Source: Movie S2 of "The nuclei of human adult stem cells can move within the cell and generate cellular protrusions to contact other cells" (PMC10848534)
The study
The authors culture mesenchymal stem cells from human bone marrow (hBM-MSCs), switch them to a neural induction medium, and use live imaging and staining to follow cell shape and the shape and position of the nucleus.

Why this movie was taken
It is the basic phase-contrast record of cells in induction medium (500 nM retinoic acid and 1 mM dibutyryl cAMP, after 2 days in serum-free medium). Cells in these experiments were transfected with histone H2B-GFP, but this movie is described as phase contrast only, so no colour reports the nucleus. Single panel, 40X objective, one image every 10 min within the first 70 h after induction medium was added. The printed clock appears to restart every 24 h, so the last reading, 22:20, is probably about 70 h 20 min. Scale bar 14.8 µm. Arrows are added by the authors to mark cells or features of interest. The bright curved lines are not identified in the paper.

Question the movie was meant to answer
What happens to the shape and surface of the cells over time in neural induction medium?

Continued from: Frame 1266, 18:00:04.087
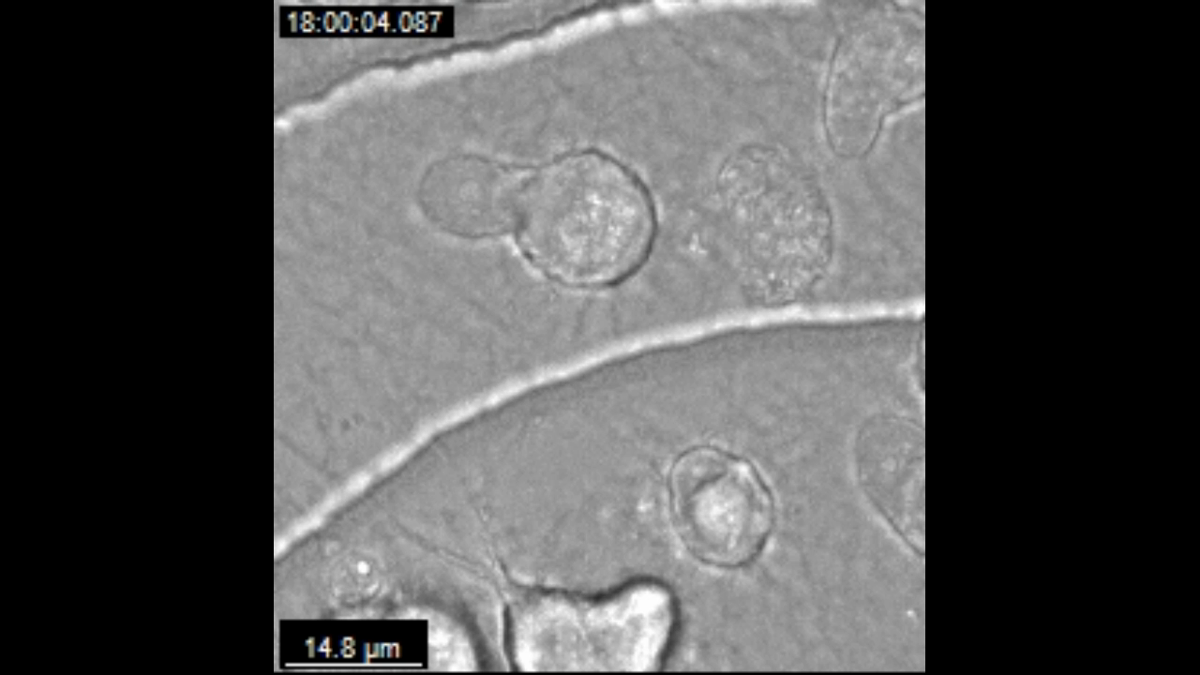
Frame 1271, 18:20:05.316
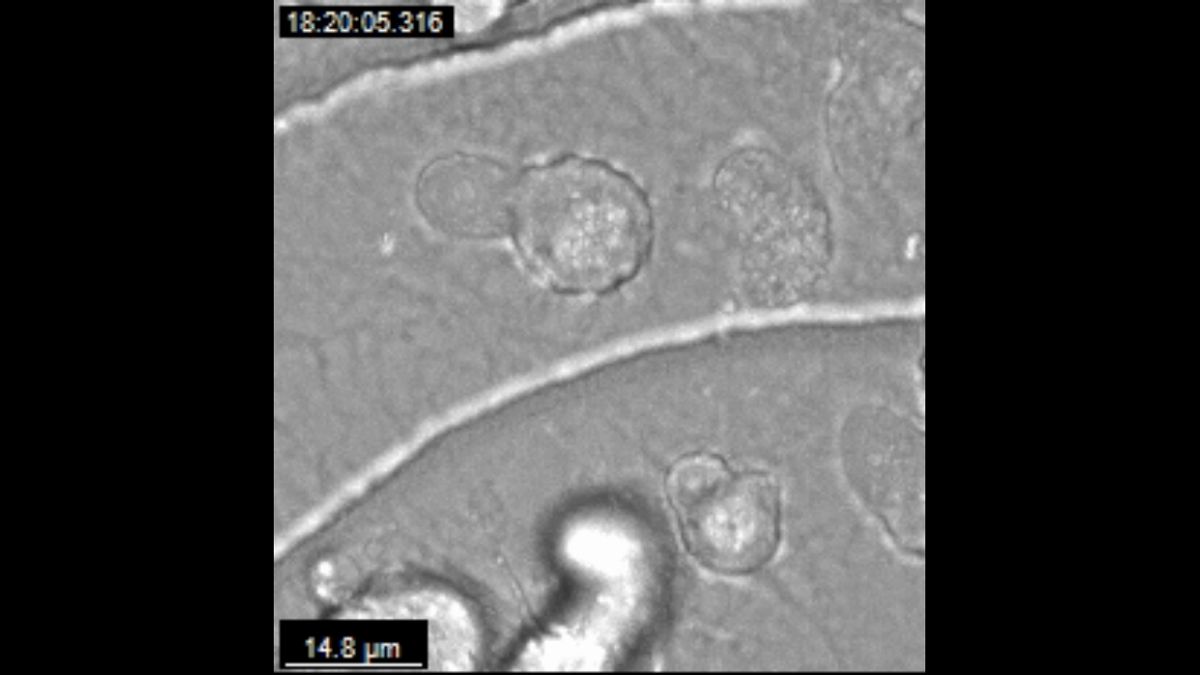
The domed neighbour drives part of its body outward as a thick lobe while still tethered by fine threads. The horn at 18:00 becomes a peak by 18:10, then a bent, blunt lobe about 9 µm wide by 18:20, advancing roughly 4 µm per 10 min toward the smaller cell. Its brightness and blurred rim suggest it is lifting off the substrate. Contraction against the remaining anchors probably squeezes cytoplasm through weaker cortex. The continuous change from horn to lobe makes an overlying cell less likely, and the lobe's width argues against a neurite. The threads become fewer, as if anchors are releasing.

The smaller cell's smooth outline was temporary: a notch returns by 18:10 and a lobe stands out again by 18:20, consistent with fluctuating cortical tension.

The larger cell's body margin turns scalloped, probably with small surface folds or blebs, while its lobe and spot persist. The cell at the field's edge loses its distinct finger as its margin fades and broadens, probably by flattening.

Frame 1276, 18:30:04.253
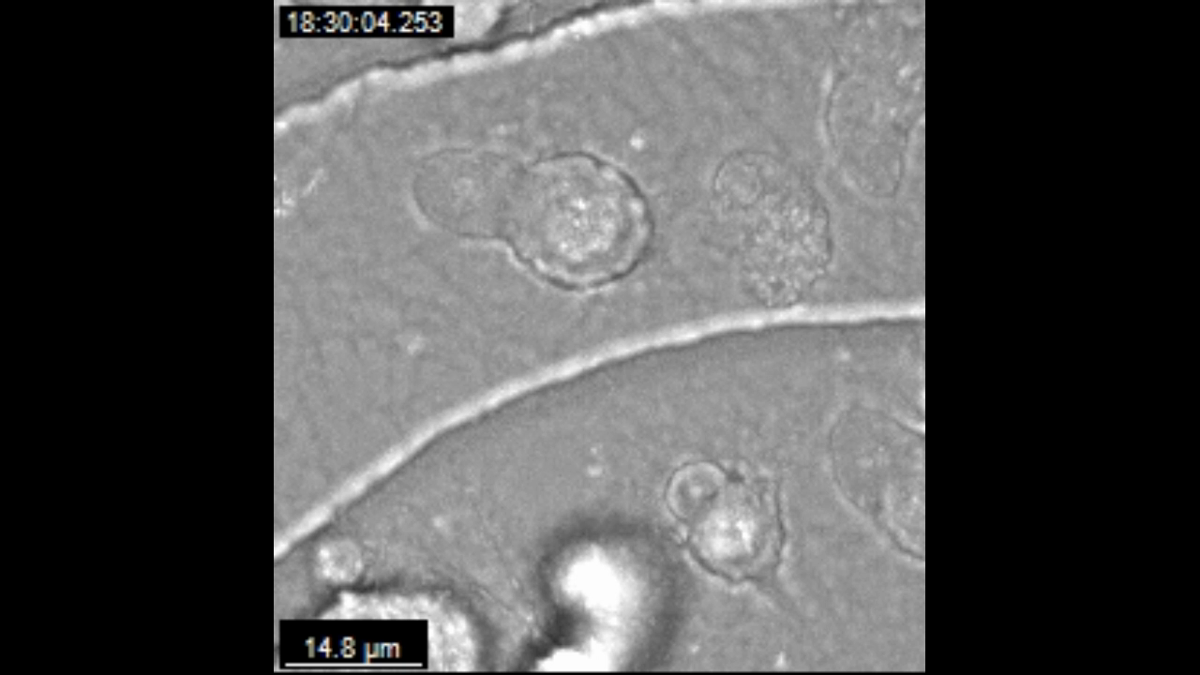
The domed neighbour now begins to pull back the thick lobe it has just pushed out. The tip retreats about 3 to 4 µm in 10 min, close to its speed of advance, and the body withdraws too, so the lobe is a short-lived, cortex-driven protrusion rather than a growing process. It stays blurred, as it would if held above the substrate. The round body about 5 µm wide, loose beside the next dome since 17:10, has shifted again, so it is more likely a shed fragment than a bleb of this cell.

The larger cell smooths its scalloped margin, so those folds or blebs were transient, and its neck opens broadly while the lobe keeps its spot.

The smaller cell does the reverse. Its spotted lobe becomes rounder and more pinched, its body margin turns ragged, and a short taper appears opposite the lobe. The taper draws out along a thin thread that was already attached there hours earlier, so tension on an old retraction fibre explains it better than a new process.

In the kidney-shaped cell, the round spotted zone seen since 14:40 stands out more clearly from the granules. It could be a nucleus, but nothing here labels it.

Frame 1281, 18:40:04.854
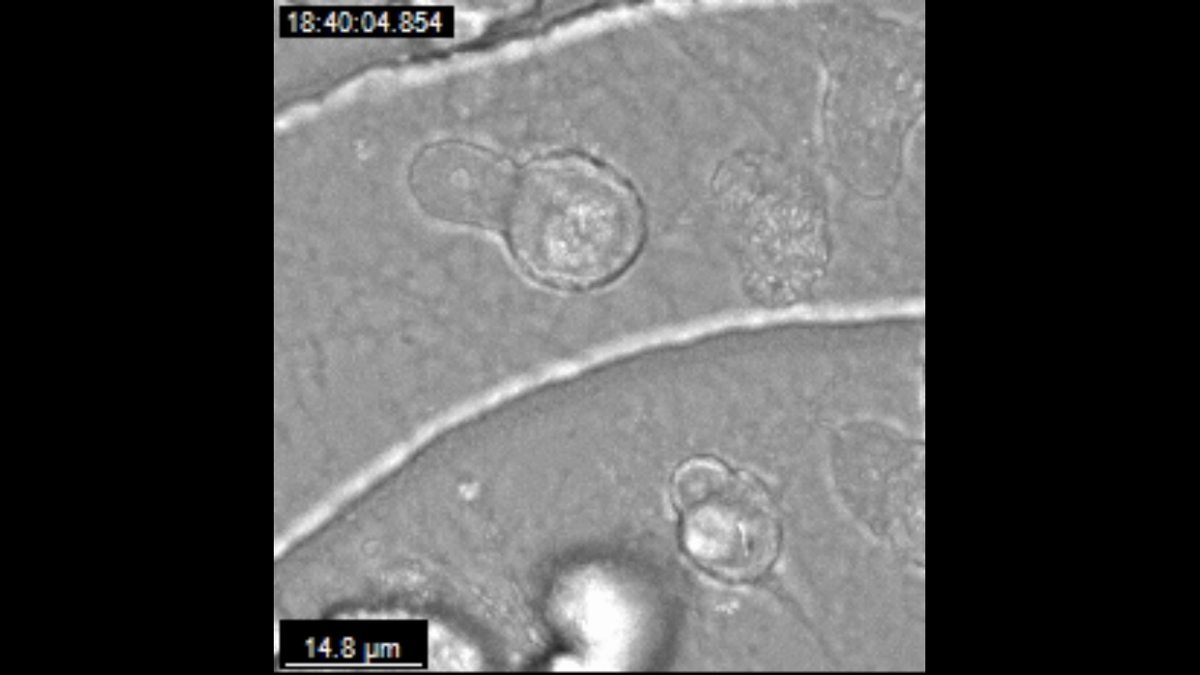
The domed neighbour keeps contracting at a similar rate. Its thick lobe retreats another 2 to 3 µm, its body withdraws further, and fine parallel threads stand out between it and the next dome, probably retraction fibres or folds in thinned membrane. The small round body is no longer in view, leaving only a faint ring about 2 µm wide and some granules. Because it had already shifted along the next dome for more than an hour, it has probably drifted or tipped out of focus rather than been taken back as a bleb.

The smaller cell rounds up from its ragged outline, probably by regaining even cortical tension, and its refractile core shifts within the body. Its tail reads as a thread about 11 µm long, while the body barely moves. The thread follows the line of a fibre anchored there since the previous morning's clock readings, so it has probably become easier to see under tension rather than grown out as a new process.

The larger cell's neck sharpens again around the same spotted lobe. The kidney-shaped cell's round zone is less distinct; in a cell this still, a small focus change could explain that, so a nucleus there remains possible.

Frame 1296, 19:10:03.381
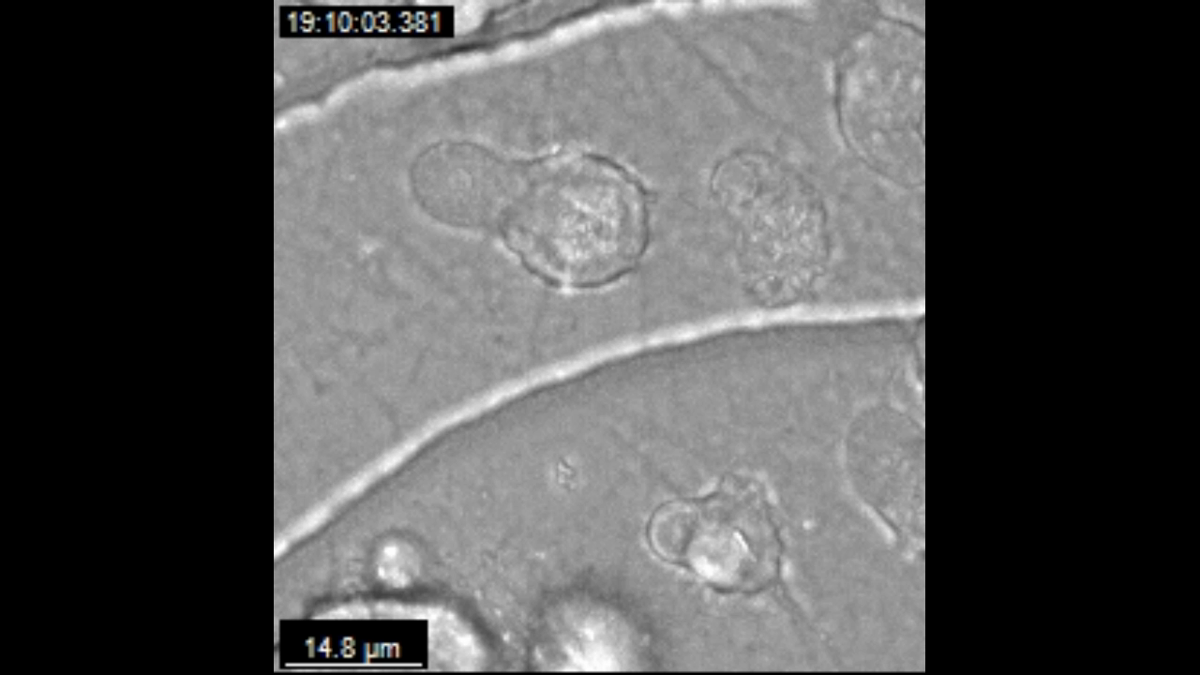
The smaller cell moves its lobe round the body while its anchored thread stays put. The spotted lobe travels about an eighth of a turn in 30 min, yet the thread's root and the refractile core keep roughly their places. This argues against the whole cell rotating and fits a nucleus moving inside it, perhaps helped by a travelling zone of weak cortex. The thread thickens at its root by 18:50, then thins without lengthening, as a retraction fibre would. The margin opposite turns ragged again.

The larger cell becomes scalloped and its neck opens broadly, while its lobe and spot hold position.

The domed neighbour's thick lobe pauses around 18:50 to 19:00, then drops back about 3 µm, still blurred, so the cell is probably lifting from the substrate. The small spotted round body, about 5 µm wide, is again in view on the next dome. Its return without a stalk supports a loose fragment rather than a bleb.

The cell at the field's edge takes back its finger and rounds up with a sharper margin. The kidney-shaped cell's clear round zone regains its outline, so a nucleus there remains possible.

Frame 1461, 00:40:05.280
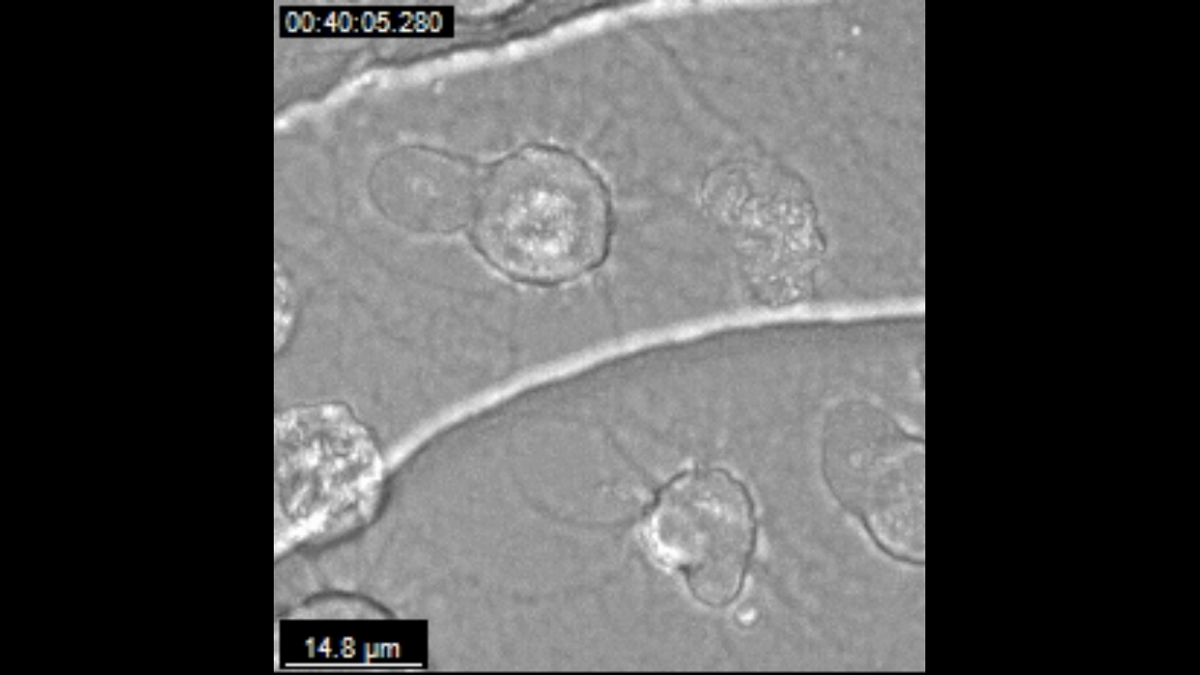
The domed neighbour is lost from the field: it stays blurred while drawing down to the edge, and by 19:50 it is gone, leaving only fine granules. It probably detached, since other blurred, rounded bodies drift past at 19:30 to 19:40, though it may simply have moved out of view. The next dome and the loose small round body remain.

The edge cell breaks into refractile beads by 21:20, blebs by 21:30 and branched strands by 21:50, with fragments nearby at 22:40, probably dying. At 00:00 a swollen, vesicle-filled ball lies near its place, then drifts out of focus. A similar ball reaches the opposite margin at 00:20, and by 00:40 a vesicle-packed body sits across the curve, so it probably arrived afloat rather than by crawling.

The flat cell on the smaller cell's far side shows the larger cell's layout: a clear zone with a spot from 19:40, set off from the granular body by 22:40. The repeated pattern favours off-centre nuclei. The larger cell keeps its lobe and spot, and creeps about 3 µm lobe-first.

The smaller cell again shows two lobes by 21:00, consistent with a lobed nucleus. After 23:40 a faint outline about 14 µm long appears beside it, perhaps a thin bleb or lamella.

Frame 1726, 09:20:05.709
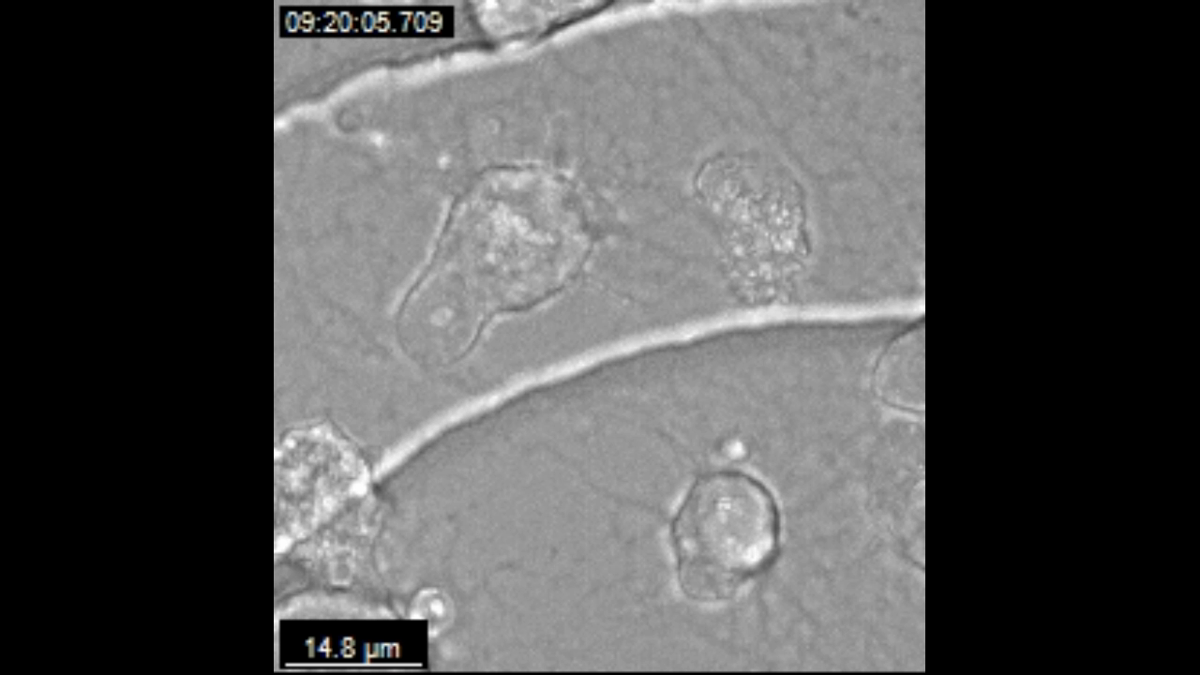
The larger cell swings its spotted lobe quickly round the body between 02:00 and 03:40, about a quarter turn, then more slowly, probably as its off-centre nucleus moves along the edge. By 05:00 the neck has opened broadly, and fine spikes, probably retraction fibres, fringe the body opposite the lobe. The pear-like outline and duller body at 09:20 suggest some flattening, but the neck has widened and narrowed before, so this shape may not hold. The layout resembles front-rear polarity, although the cell hardly travels.

The vesicle-packed body lies across the curve and its granular contents extend beyond it from about 04:50, reaching the domed neighbour by 06:50. The advance takes hours and its coarse granules rearrange little between images, so slow slumping of a settled, dying cell is as likely as active spreading. A small vesicle-bearing body appears there by 07:30, probably a fragment.

The smaller cell's faint side outline is gone by 02:00, so it was transient; the cell becomes rounder but keeps a lobe. The far-side cell loses its distinct lobe and margin contrast, probably by flattening. The kidney-shaped cell barely changes. Only fine threads radiate from the cells, with no thick neurite-like process.

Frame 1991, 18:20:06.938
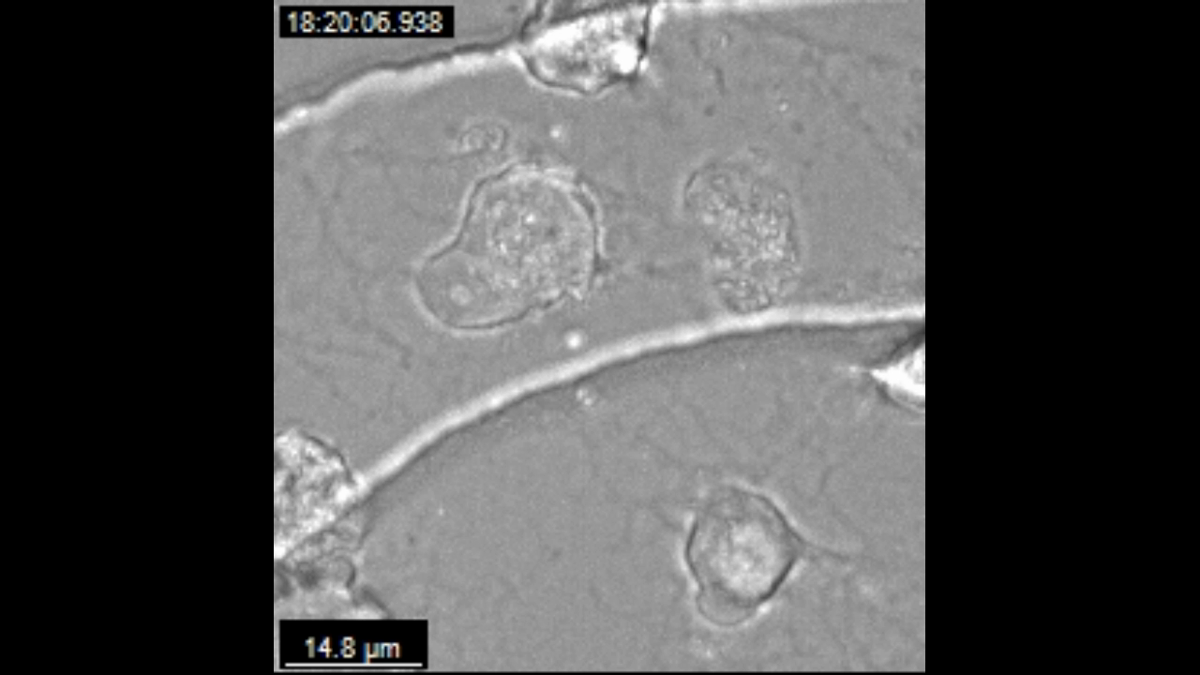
The larger cell takes in its lobe while the central spot stays near the cell edge, so the spot probably belongs to an off-centre nucleus that the membrane sometimes wraps tightly. The neck is sharp from 09:50 to 11:50. The lobe then swings nearly a quarter turn by 12:20, with a curved inner boundary behind the spot that could be a nuclear envelope. By 13:50 body and lobe form one smooth oval; the lobe partly returns by 15:20, merges at 16:40 and re-forms by 18:20. Threads opposite it between 13:50 and 16:40 mostly fade, as expected of retraction fibres.

The smaller cell's lobe shifts round one side and back, arguing against steady rotation. Its tapered tail, about 7 µm long, is new since 16:40; whether it is a fibre or an early process is still open. Finer, branched threads also spread over the substrate around this cell.

Along the curves, one smooth-edged cell contracts into a refractile, pointed body by 16:40, and another pushes across and then holds there, so contraction and migration continue.

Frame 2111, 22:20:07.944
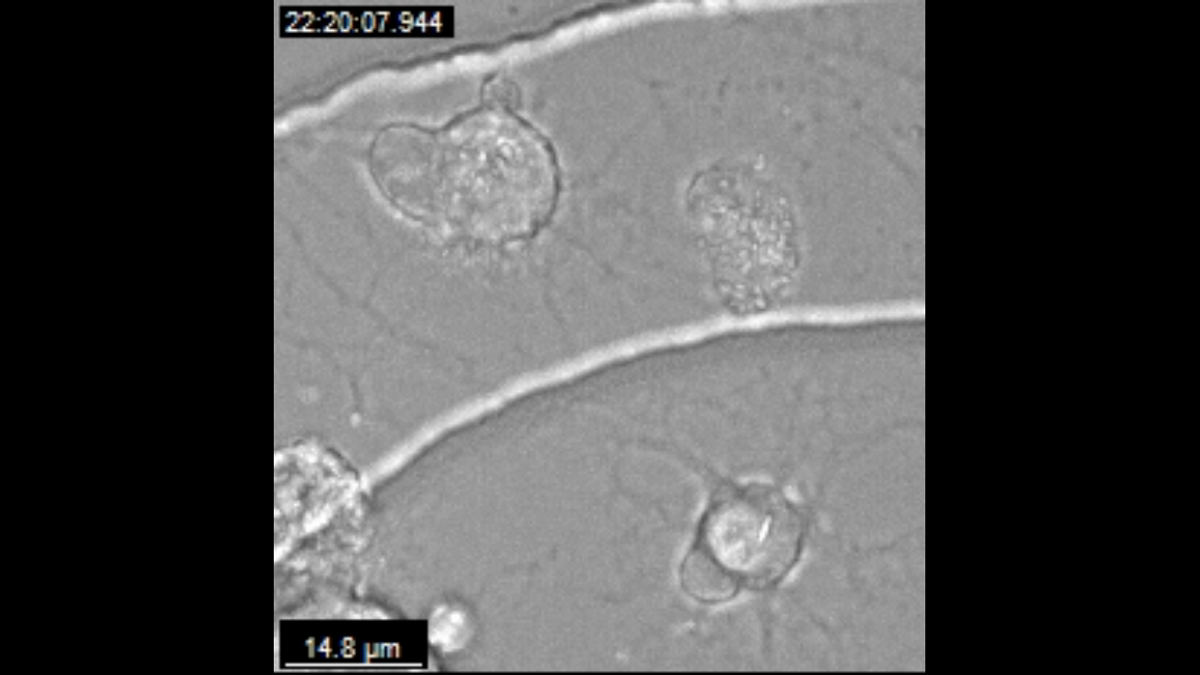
The larger cell now travels about 7 µm toward the far curve, and roughly 4 µm of that comes between 21:00 and 21:40, while its lobe swings round toward the leading side. The spot shows in the lobe until 22:00 but is indistinct at 22:20. In earlier H2B work these cells carried the nucleus at the front when they migrated (PMC9712539), which fits a nucleus in this lobe. A fringe of fine threads on the trailing side fits retraction fibres from releasing adhesions. The small vesicle-bearing body touches the cell by 19:40 and moves with it, either stuck to it or pushed along.

In the smaller cell, the refractile core crosses the body between 20:10 and 21:00 and the lobe becomes sharply pinched by 22:20, suggesting that the contents move inside a remodelling cortex. Its tapered tail keeps its place from 18:20 to 22:00, continuing as a thin thread about 11 µm long at 20:20; only the root is indistinct at 22:20. Branched threads around the cell last too, so thin processes can't be excluded, though fixed retraction fibres are likelier.

Two refractile cells at the margins are gone by 19:40, by migration or detachment. At about 70 h, these cells still reshape without an obvious neural form.

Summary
Mesenchymal stem cells hold their shape by balancing adhesion to the substrate against actin-myosin tension. In induction medium that balance probably shifted toward contraction and release, because flat, faint cells at 0 h withdrew their sheets and became compact, refractile bodies. Two marked cells did so by about 6 h, and several cells by about 26 h. The rounded cells did not settle. The larger cell raised a clear lobe by about 7 h, which showed a central spot from about 9 h, was lost by about 21 h and returned at about 28 h. It swung this lobe round the body for many hours, took it in by about 62 h, re-formed it by 66 h, and then moved about 7 µm by about 70 h, trailing threads. The smaller cell carried one or two lobes that travelled nearly once round it between 28 h and 35 h while an attached thread stayed fixed. In H2B-labelled cells under similar induction, moving and lobed nuclei push out such protrusions (PMC9712539), so nuclear movement is the likeliest cause of these lobes, within an active cortex. Near 42 h the domed neighbour pushed out a thick lobe, drew it back, and was lost from view by about 44 h. Other cells swelled, broke up or drifted away, so some cells probably died. I saw no clear division.

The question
The movie answers the descriptive question clearly for these few cells: they go from flat to compact, and their surfaces keep forming protrusions that appear, move and disappear. Compare 0 h with clock 10:50 (about 35 h). The pair at 18:00 and 19:10 (42 to 43 h) shows surfaces changing within about an hour, and 22:20 (about 70 h) shows lobes still present. It answers only partly what this means. No thick neurite-like process appears, only fine threads, and shape alone can't establish or exclude neural commitment. In the study's companion recording without induction, cells stay flat for about 20 h, which supports an effect of the induction procedure. It doesn't separate retinoic acid, dibutyryl cAMP, serum withdrawal or stress.

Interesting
The larger cell's clear lobe holds a central spot for many hours, and a similar clear zone appears in the far-side cell. Companion H2B-GFP recordings show the nucleus filling lobes that look the same, so I am fairly confident this is an off-centre nucleus with its nucleolus. H2B-GFP with a membrane dye in this same field would settle it.

The smaller cell's lobes and an internal rod turn together while its outer thread stays anchored. The contents may turn inside a fixed margin, perhaps with a two-lobed nucleus; I am moderately confident of the movement, less of its driver. Imaging H2B with LifeAct and myosin light chain, then adding blebbistatin, a ROCK inhibitor or a microtubule drug, would show what moves it.

The kidney-shaped granular cell arrived as a swollen ball at about 38 h, collapsed within half an hour, and then kept nearly the same outline and texture to 70 h while its neighbours reshaped. It is probably a dead cell that settled, though quiescence isn't excluded. A membrane-integrity dye, a mitochondrial potential dye and a caspase reporter would separate these.

